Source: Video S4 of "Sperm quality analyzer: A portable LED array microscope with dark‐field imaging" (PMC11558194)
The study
The authors build a small, low-cost microscope lit by an array of individually controlled red-green-blue LEDs, and write software to track swimming human sperm. Changing which LEDs are lit gives different kinds of image contrast.

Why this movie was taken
It is one of a set showing sperm under different LED patterns (bright field, dark field, the two combined, and Rheinberg). This one is Rheinberg imaging with a 20× objective, a single panel. Colours come from the LED colours (optical staining), not from a dye or a molecular marker. The sperm, from a reproductive medicine clinic, were purified by swim-up, diluted in fertilization medium and placed in a counting chamber 10 µm deep. No drug treatment is described; the temperature is not stated for this movie. The printed clock runs from 0.03 to 0.93 s over 28 frames, about 0.033 s apart. Scale bar 20 µm (field about 120 µm wide).

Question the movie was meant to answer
What can be seen of individual sperm and their movement with this type of illumination?

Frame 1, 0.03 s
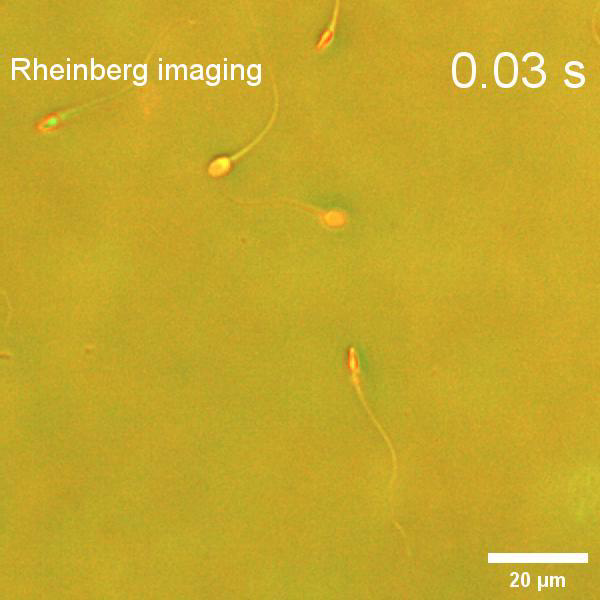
These are human sperm, each built to carry a paternal genome to an egg. The flattened head holds tightly packed DNA under an acrosome, the midpiece wraps mitochondria around the base of the tail, and the long flagellum drives swimming. Inside the flagellum, dynein motors use ATP to slide microtubule doublets of the axoneme. Because the doublets are tethered, sliding becomes bends that normally travel from the neck toward the tip and push the cell head-first. Swim-up has enriched for motile cells, and the movie asks how much of each cell's shape and beat unstained optical contrast can reveal.

Five sperm show heads here. The two near the centre present broad ovals, so their paddle-shaped heads probably lie flat to the view, whereas the lower, upper and left cells show narrow, bright-edged profiles, as expected if seen nearly edge-on. The same head can therefore look normal or thin depending on roll. The tails are curved, with a gentle S in the lower cell, consistent with bends caught mid-beat, though one frame cannot separate beating from a resting curve. Their far ends fade, probably because the flagellum thins and leaves focus within the 10 µm depth. Speed and rolling remain to be seen.

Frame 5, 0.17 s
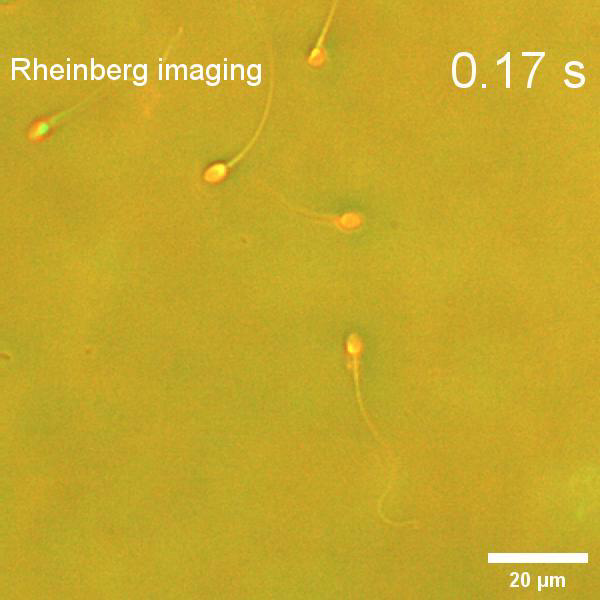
The sperm are swimming: all five move head-first by about 1.5 to 4 µm in 0.13 s, or roughly 10 to 30 µm/s. At least two tails are bending actively. The lower cell's far tail sweeps to one side and then the other, and the right-hand central cell's tail returns to a similar shape after about 0.1 s. That suggests a beat near 10 Hz, though at 30 frames per second a faster beat could look the same. Dynein on opposite sides of the axoneme probably takes turns driving these bends. The left-hand central cell stays broad, holds nearly the same one-sided tail curve and advances least.

The lower, upper and left cells also roll. Their heads go from narrow to broad, up to a quarter turn, which supports the view that thin profiles were flat heads seen edge-on. The upper head shortens as it widens, so it probably also tips toward or away from the viewer. A beat with some out-of-plane motion would produce both. The lower cell's roll reveals a small bump beside its neck, probably a retained cytoplasmic droplet.

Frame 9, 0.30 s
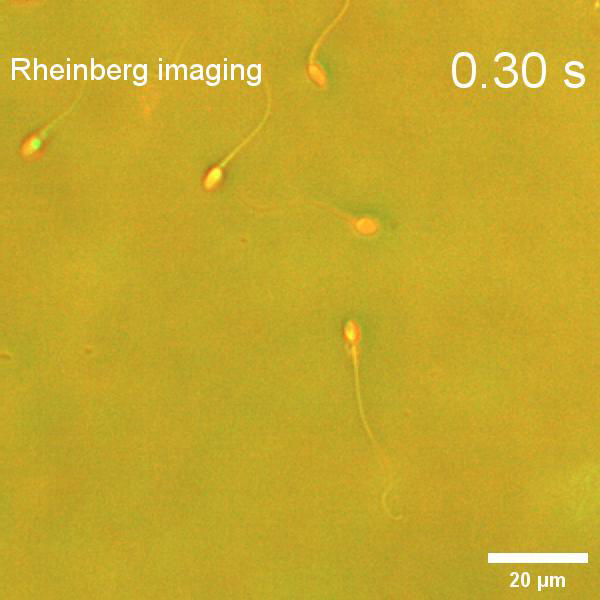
The sperm keep turning flagellar beats into forward travel, but unequally. Four advance about 3 to 4 µm in 0.13 s (roughly 20 to 30 µm/s), while the left-hand central cell gains only about 1 µm. That cell's flagellum is now clearly active: its curve straightens near the neck, re-forms, then sits farther from the head, which fits bends travelling toward the tip. Much of its effort shows up as a head swing of about 30°, perhaps because of an inefficient waveform or drag from a chamber wall. The right-hand central cell again nearly repeats its tail shape after about 0.1 s, with the bend lying slightly farther toward the tip, so its beat is probably a little faster than 10 Hz.

The upper cell's head swings until it is angled against its tail at the neck. With no inertia to speak of at this scale, sideways forces from the tail must be balanced at once, so the head yaws. Its profile also lengthens, which roll about the long axis cannot do, so the head is probably tipping back toward the plane of view. The lower cell's head narrows slightly by 0.30 s, probably further roll, and its neck bump travels with it, so it is attached.

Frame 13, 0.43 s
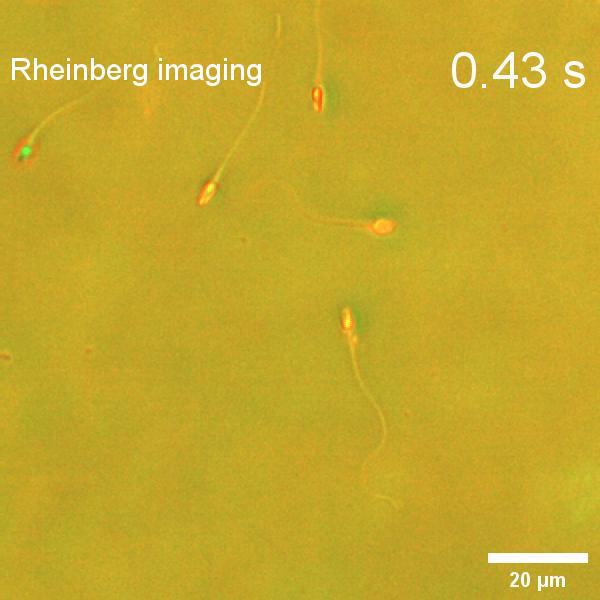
The left-hand central sperm now converts its beat into travel: it covers about 3 µm in 0.13 s, against about 1 µm before, so its slow progress was temporary rather than a lasting defect. Its head turns from broad to narrow, mostly between 0.30 and 0.37 s, so this cell rolls too, and its advance per frame grows steadily from about 0.6 to 1.2 µm during and after that turn. A change in beat plane or in wall drag could explain both, but one episode cannot show that rolling caused the speed-up. The other cells make about 2 to 5 µm, with the upper one fastest.

The upper cell's head comes back into line with its tail and turns nearly edge-on. The lower cell also narrows, and its neck bump switches sides, as expected if an attached droplet is carried around by roll. Its tail looks straightest at 0.33 to 0.37 s, just as the head turns, so the beat plane is probably turning edge-on with the head. By 0.43 s its mid-tail bend is plain again and has moved several micrometres tipward since 0.40 s, supporting a head-to-tip wave. The right-hand central tail nearly repeats again after 0.1 s while its head stays broad, so beating need not bring visible roll.

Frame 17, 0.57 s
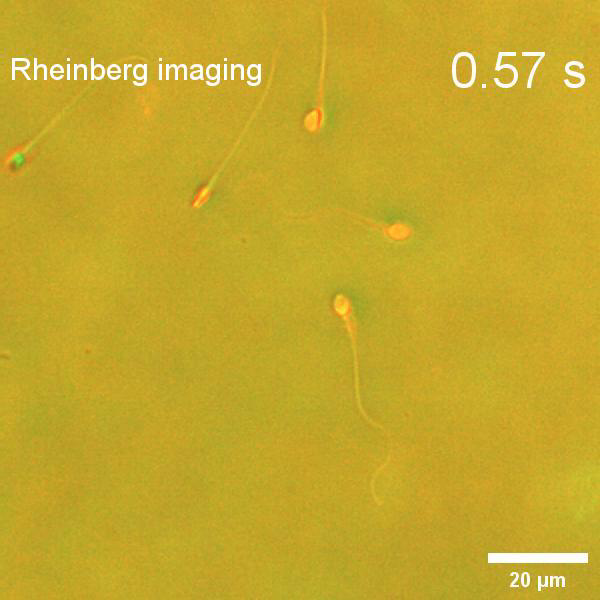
The lower sperm now shows a clear travelling wave. From 0.43 to 0.50 s its main tail bend moves about 11 µm farther from the head, roughly 170 µm/s, and by 0.53 s a similar bend has replaced it nearer the head, so its beat is near 10 Hz. The right-hand central tail also nearly repeats after 0.1 s, again slightly further on in its cycle, which fits a somewhat quicker beat. A beat near 20 Hz, sampled at this rate, should seem to run toward the head, so the steady tipward motion strengthens these estimates. Each wave presses backward on the fluid while the cell itself gains only about 3.5 µm over the interval, because slender tails slip heavily in viscous fluid.

The upper cell, again the fastest (about 4.5 µm), rolls gradually from nearly edge-on to broad, and the lower head also broadens. The left-hand central cell slows to about 1.5 µm while its head remains narrow, which weakens the earlier link between its turn and its speed-up; wall drag or a changing waveform remain possible.

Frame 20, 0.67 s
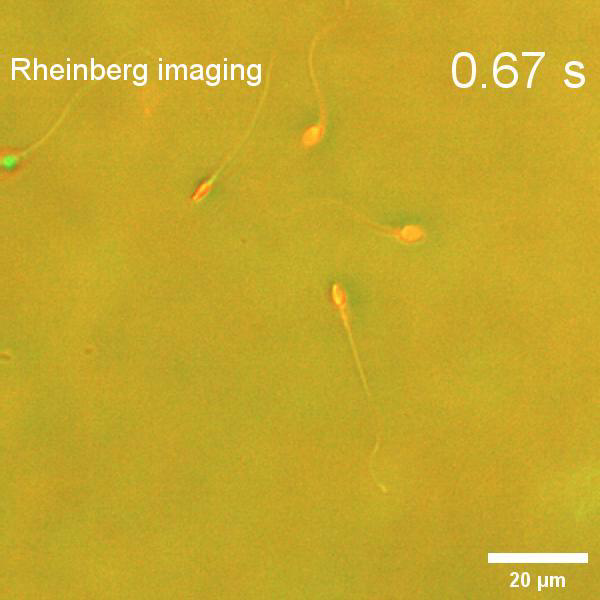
The sperm keep beating, but thrust does not always become progress. The left-hand central cell loses ground: its head slides about 1 µm, mostly backward, over 0.10 s while swinging a little, and its nearly straight tail bows. At this scale a head cannot coast and yields at once when the tail's push changes direction, so a recoil is possible. The slide, however, lasts about as long as a whole beat in the neighbours, so a single recoil stroke explains it poorly. Its head is still edge-on, so much of its beat may lie in depth and push it partly out of the plane of view.

The upper, right-hand central and lower cells still advance about 2 to 3 µm in 0.10 s (roughly 20 to 30 µm/s). The upper cell's tail stays fairly straight until 0.63 s, then curves strongly by 0.67 s as its head tilts against it, repeating the earlier yaw. The right-hand central tail flattens near the neck and regains its arch within 0.1 s, with little change in its broad head. The lower head narrows, indicating more roll, as its tail straightens and fades in the middle, probably leaving focus. The left-hand cell is swimming out of view.

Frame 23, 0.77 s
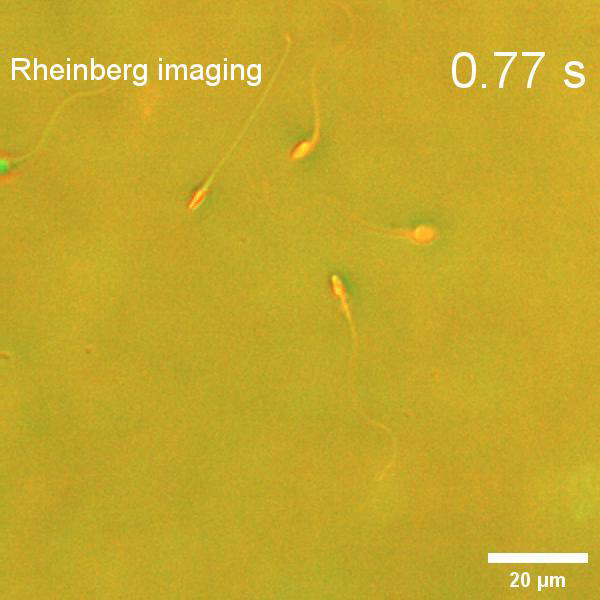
The sperm keep swimming, and the tail changes fit a steady beat that the frames sample unevenly. The right-hand central cell's tail now nearly repeats after 0.07 s, whereas earlier it came back slightly past the same shape after 0.1 s. One rhythm explains both: a cycle of about 0.085 s, near 12 Hz, falls between two and three frames. Its bends run toward the tip by about 8 µm per frame, roughly 250 µm/s. The upper cell's head swings against its neck, partly realigns and swings again after 0.07 s, which fits a similar rate. It still advances about 3.5 µm, since thrust continues through each yaw.

The lower cell's nearly straight tail becomes a deep S around the moment its head is edge-on, and its outer bend shifts about 5 µm tipward. The same tail also looked straight at 0.33 to 0.37 s, as the head turned edge-on, so roll has probably swung the beat plane toward the viewer and is now bringing the bends back into view; dynein building new curvature could add to this. The left-hand central cell regains about 2 µm as its bowed tail straightens, so its backward slide was not lost motility.

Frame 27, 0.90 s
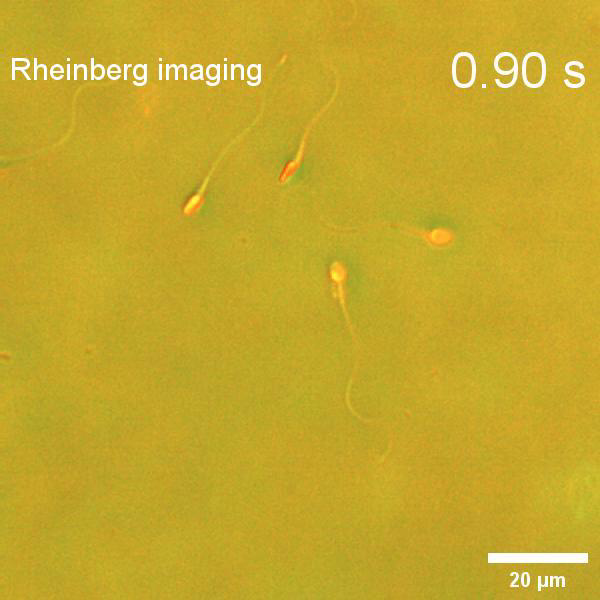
The sperm keep swimming while roll changes how much of each beat can be seen. The left-hand central cell's tail looks nearly straight while its head is edge-on, then shows a clear S by 0.90 s as the head broadens. Roll probably brought a beat plane seen edge-on into view, though new bending is possible. The roll explanation need not apply to every cell, because the upper cell turns edge-on with its tail still curved. The left-hand central cell gains only about 1.5 µm, against 3 to 5 µm for the other three fully in view.

The right-hand central tail and the upper cell's head yaw this time nearly repeat after 0.1 s, as expected when a steady 12 Hz beat is sampled every 0.033 s.

The lower head broadens abruptly by 0.80 s and shows its neck bump on the side where it first appeared, opposite to where it lay at 0.43 to 0.57 s. Edge-on views about 0.33 s apart and this return fit one full turn in roughly 0.7 s, although rocking half a turn each way could look the same. A tail bend moves about 4 µm tipward by 0.83 s, then a similar one appears nearer the head, supporting repeated head-to-tip waves. The left cell's head has left view, its tail still bending.

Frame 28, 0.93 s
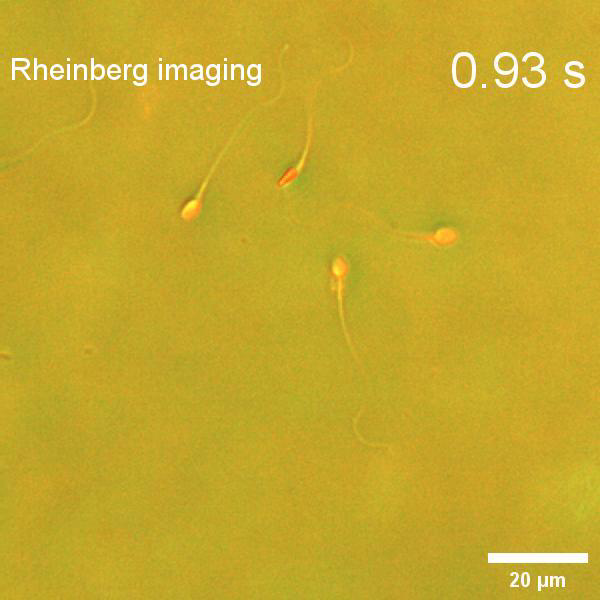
The sperm end the record still swimming, with bends travelling from head to tip in several cells at once. The outer tail bend moves about 5 to 6 µm tipward in 0.033 s in the left-hand central, lower and exiting left cells, roughly 140 to 180 µm/s, close to the lower cell's earlier wave. In the left-hand central cell this shows that active bending contributes to its S, so roll alone is not enough; its head does broaden further. All four heads still in view advance only about 1 µm.

The upper cell's mid-tail sweeps sideways by about 3 µm as its edge-on head tilts more against the neck, again fitting yaw that balances tail force. The right-hand central tail's arch moves away from the neck while its head stays broad, the next step of its steady 12 Hz wave. A middle stretch of the lower tail vanishes between two visible parts, as it did in part at 0.40 and 0.67 s, probably because it leaves focus, which supports an out-of-plane beat. These shapes cannot tell us about fertilizing ability.

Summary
A human sperm swims by sliding axonemal microtubules with dynein. The bends this makes travel tipward along the flagellum and push fluid backward, so the cell moves head-first. All five sperm were motile. From 0.03 to 0.93 s the upper cell's head made a net advance of about 29 µm, the right-hand central about 23, the lower about 19 and the left-hand central about 10 to 11, averaging roughly 32, 26, 21 and 12 µm/s. The left cell covered about 10 µm by 0.57 s before its head left view. The right-hand central tail beat steadily near 12 Hz, with waves running tipward at roughly 250 µm/s; waves of about 140 to 180 µm/s ran along the lower tail and, at the end, two others. Progress was uneven: the left-hand central cell slid back about 1 µm by 0.67 s while its tail still moved. Heads yawed at the neck, and four cells turned between broad and edge-on, showing roll. The lower cell fits one turn in about 0.7 s, and its tail looked straightest as its head turned edge-on. The right-hand central head stayed broad throughout. Inertia is negligible, so each change in tail force shows at once as head movement.

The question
The movie answers it partly. Rheinberg contrast shows head outline and orientation, the neck and a length of tail in living, unstained cells (0.03, 0.57 s). Across frames it shows head-first progress, yaw and roll (upper and left-hand central cells, 0.57 to 0.93 s) and travelling bends. Beat rate can be read where the whole wave is followed: the right-hand central tail nearly repeats after two or three frames, and its tipward steps fit about 12 Hz. The other rate that would look the same, about 42 Hz, lies outside the 0 to 30 Hz range reported for human sperm (PMC10916019). Limits remain. Far tails fade, and the lower tail loses a middle stretch at 0.40, 0.67 and 0.93 s, probably through focus, so full waveforms are not recovered. Roll mixes with the beat in a flat projection, which can then look irregular (PMC8249298), so the lower cell's rate, near 9 to 10 Hz, is less certain. Head shape depends on orientation, so a narrow head need not be abnormal. The acrosome and midpiece are not clearly delimited, and this movie alone cannot show whether Rheinberg contrast is better than other patterns.

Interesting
1. The right-hand central head stays broad for 0.9 s while neighbours turn edge-on. Its beat may be nearly planar, or a chamber wall may suppress its roll. In other work human sperm swam flat against glass without rolling only in fluid thicker than 20 mPa·s (PMC4667638), so a wall alone may not be enough. The difference is clear, though rocking through a small angle or exact half-turns between frames could be missed; the cause is a guess. Test with fast imaging at several depths, in shallow and deep chambers.

2. The lower cell carries a bump beside its neck that marks its roll: it lies on one side until 0.30 s, on the other from 0.43 s, and back on the first from 0.80 s. With the edge-on views this gives about 1.4 turns per second, or half-turn rocking. Holographic tracking of human sperm near glass gave about 8 turns per second in one direction (PMC8249298), so this cell is slow or rocks. A cytoplasmic droplet is likely, since normal human droplets sit at the neck (PMC3551780); a bent midpiece or attached debris is possible. Test with high-resolution imaging and membrane dye, comparing many cells with and without bumps.

3. The left-hand central cell advances least and briefly slides back. Its tail holds a one-sided curve at first, then looks almost straight from about 0.43 to 0.87 s while its head is edge-on. Roll may simply hide a normal beat in depth; poor waveform, wall drag or changing dynein activity could also explain its slowness. Uneven progress is well supported, its cause is not. Test by tracking the whole flagellum in three dimensions, measuring wall distance and calcium.

